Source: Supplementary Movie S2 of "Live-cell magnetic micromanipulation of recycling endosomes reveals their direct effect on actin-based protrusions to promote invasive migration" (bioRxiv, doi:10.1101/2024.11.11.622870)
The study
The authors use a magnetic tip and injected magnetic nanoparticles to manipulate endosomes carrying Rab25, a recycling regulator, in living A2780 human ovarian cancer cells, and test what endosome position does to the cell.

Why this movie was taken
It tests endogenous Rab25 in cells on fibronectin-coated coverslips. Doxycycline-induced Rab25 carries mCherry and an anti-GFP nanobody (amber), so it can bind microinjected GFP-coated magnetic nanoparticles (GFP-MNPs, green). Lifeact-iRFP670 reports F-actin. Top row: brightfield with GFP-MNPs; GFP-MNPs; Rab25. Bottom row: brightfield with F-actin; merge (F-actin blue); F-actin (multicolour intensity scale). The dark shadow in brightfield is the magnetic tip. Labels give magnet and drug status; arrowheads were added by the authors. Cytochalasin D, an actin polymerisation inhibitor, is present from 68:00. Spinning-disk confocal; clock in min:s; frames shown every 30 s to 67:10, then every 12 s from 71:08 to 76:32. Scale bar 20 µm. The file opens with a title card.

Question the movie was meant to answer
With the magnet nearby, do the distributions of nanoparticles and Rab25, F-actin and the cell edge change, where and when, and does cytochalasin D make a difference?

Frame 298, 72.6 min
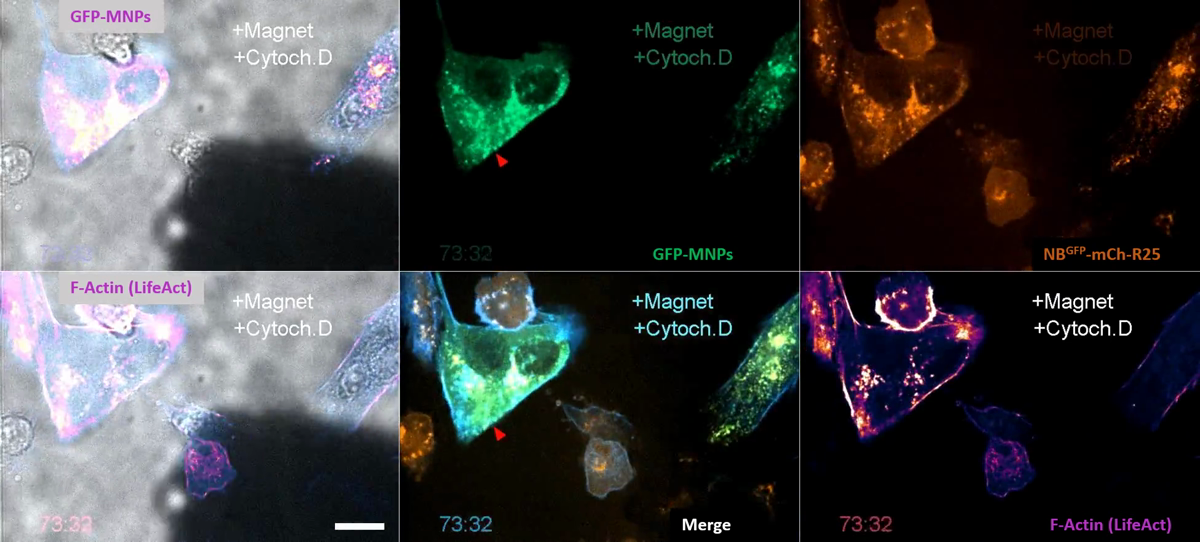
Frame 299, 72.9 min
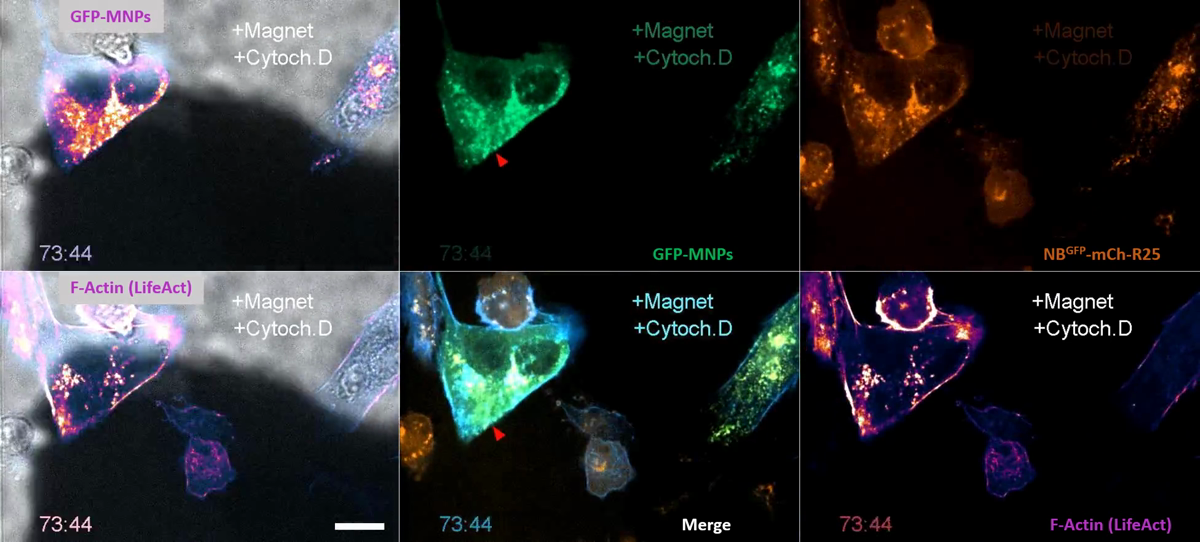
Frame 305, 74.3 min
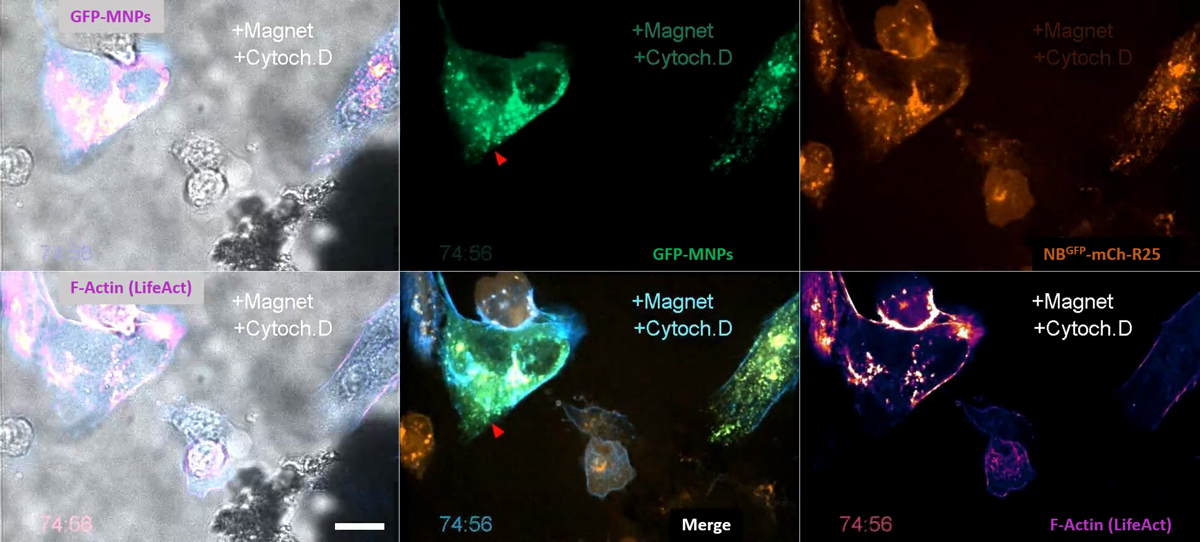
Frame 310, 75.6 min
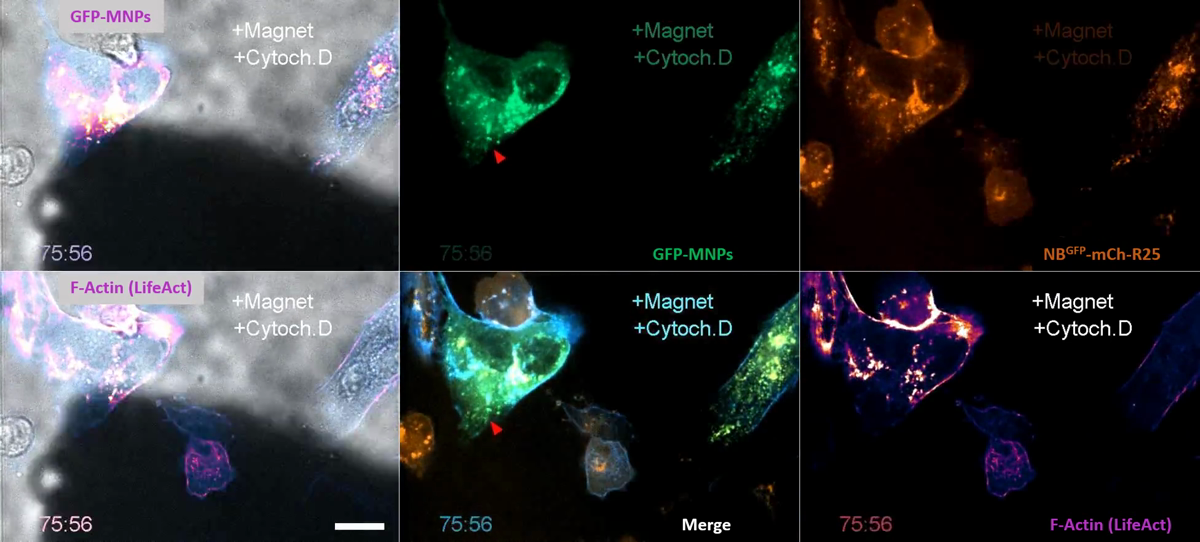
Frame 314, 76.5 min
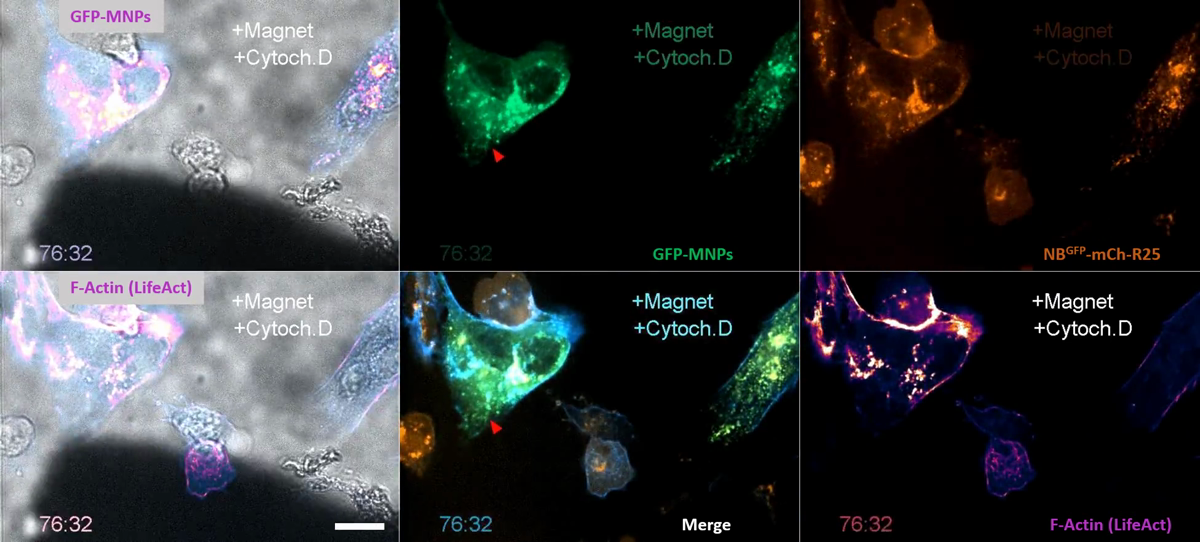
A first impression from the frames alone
Corner actin cortex collapses inward under cytochalasin D while dim particle-bearing cytoplasm stays behind. Frames: corner F-actin falls from about 73:56 and is nearly gone by 74:56. The far end of the clumps moves about 19 µm inward, fastest near 0.45 µm/s, then creeps. A faint GFP-MNP haze and a pale cell outline still reach toward the old corner, so cortex and cell edge part company. Other cells and the internal foci barely move, which argues against a general focus shift. Known: capped barbed ends stop cortex repair, and residual myosin tension can pull a weakened network inward. Inference: this is a local cortical rupture followed by recoil, with a slow tail like relaxing tension. It begins minutes into the drug and while the tip lies over this corner, so pull, tip contact or prior particle loading could set where the cortex fails. One event in one cell cannot separate these.

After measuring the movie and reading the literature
Drug-weakened actin recoils, leaving a faint cell edge
In one cancer cell, a few minutes after an actin-blocking drug was added, the bright actin at one corner was drawn about 20 micrometres inward, carrying nearby particles with it, while a thin, actin-poor remnant of the corner stayed in place; the cause was not tested.

What cannot be decided comes first. This is one corner of one cell, in one of two injected cells and the only cytochalasin movie opened. Tension, adhesion and membrane were not labelled, and no drug-treated, magnet-free cell was filmed, so the mechanism is inference.

The event itself is real. About five and a half minutes into cytochalasin D, bright actin at the pointed corner was drawn some 20 µm inward in 72 s, at up to 0.41 µm/s, then crept to 23 µm. The left margin bundle shortened into nearby foci. The faint edge, seen in GFP and weak LifeAct, pulled in 3-4 µm and stopped while bright actin went on leaving: strongly labelled area fell from 153 to 3 µm2, faint GFP area from 345 to 250. At a higher GFP threshold the area nearly halves, so the remnant is thin or dim and 'stationary' depends on threshold.

The first reading needs correction. The foci nearest the corner moved about 7 µm. Rab25 and particle bands travelled inward with actin, so the haze is a depleted remnant. Two neighbours without detectable GFP also lost cortex in the same minutes, one along an arc and one by opening holes. They show that cortical loss does not need particles, but neither shows an equal recoil.

The likeliest account is poorly repaired actin losing its hold and being pulled in by residual tension. The slow tail does not prove it; a sigmoid fits at least as well as an exponential.

Did particles choose the site? Across 24 margin sectors, actin loss did not follow GFP or Rab25 at frame 298, and the worst sector ranked only 10th and 11th. A weak, non-significant trend in favour appears at frame 292, before a refocus. That claim is dropped. The magnet did not set direction: motion was away from it and its return changed nothing. Yet onset coincided with the tip over the corner, so a trigger is not excluded, although passes at frames 284 and 293 provoked nothing. A refocus at 294-297 precedes onset; a thin cortex below the new plane remains possible.

The second injected cell shows no such event while filmed in drug, though a gap hides its earlier actin loss.

The paper displays this motion in Fig 1E and scores most treated cells as retracting in Fig 1D; the passages found do not describe the separation. Rim loss with actin patches under cytochalasin is known, nearest in PMC4847871. What remains new is the timing and geometry of one event.

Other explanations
1. Particle loading chose the site (about 5%). Tested now: in 24 margin sectors, actin retained at frame 309 does not track GFP or Rab25 at frame 298 (rho -0.06, p 0.77; 0.17, p 0.43). The sector losing most ranks 10th for GFP and 11th for Rab25; richer sectors at (128,126) and (114,139) px keep 102% and 64%. From frame 292, before the refocus, there is a weak trend in favour (rho -0.37, p 0.07; -0.33, p 0.12), with rank 12 and 15; sectors are overlapping and not independent.
2. Magnetic pull, tip contact or flow as trigger (about 15%). FOR: tip over the corner at frames 299-300, at onset. AGAINST: passes at 284 (before drug) and 293 (in drug) without collapse; motion is away from the tip; most fast motion occurs with it off the corner; return at 310 does not reverse it. Magnet as driver of the direction: about 2%. One event cannot exclude a trigger.
3. Focus change or cortex at another height (about 7% as sole cause; may add to the dimness). FOR: refocus 294-297. AGAINST: continuous tracks, stable sharpness elsewhere. A thin ventral cortex is not excluded; no z-stack.
4. Ordinary whole-edge retraction (about 8%): it fits the first 3-4 µm and the shrinking GFP >15 area; against it, the faint edge then stops.
5. Bleaching or rescaling (under 2%): other foci constant, actin moves.

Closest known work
Nearest: PMC4847871 (opened). Cytochalasin B in chick fibroblasts removes stress fibres by 15 min, leaves short cortical-rim fragments and removes them by 30 min as actin patches appear; it cites Verkhovsky 1997 (not opened) for filaments converging on a myosin II core. Same: rim lost, patches present. Differs: fixed cells, no recoil kinetics, no particles.
PMC12386929 (opened): cytochalasin D shrinks lamellae with dose (100 nM partial, 3-10 µM complete), myosin II phosphorylation not significantly reduced. Differs: adhesions studied, no actin recoil leaving a faint edge.
PMC12849310 (opened): Dictyostelium cortical flow under static membrane; polymerisation-driven and stopped by latrunculin.
PMC10043271 (abstract only): myosin stress and rupture in a model cortex.
LEFT AS NEW: timing, speed and edge-actin separation of one live event, with endosomes swept along.

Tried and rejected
Particle loading as site selector: no support at frame 298, weak non-significant trend at 292. Repeat in the second injected cell: not seen in the filmed drug period. Focus shift as sole cause. Magnet-driven direction. Specificity of cortical loss to the injected cell (2 GFP-negative cells also lose cortex). Exponential tail as a diagnostic. Particles left behind as a population. Not runnable: z-stack, myosin inhibition, adhesion or membrane marker, drug without magnet, cytochalasin in another movie. Ten searches of open titles and abstracts found no matching live description.

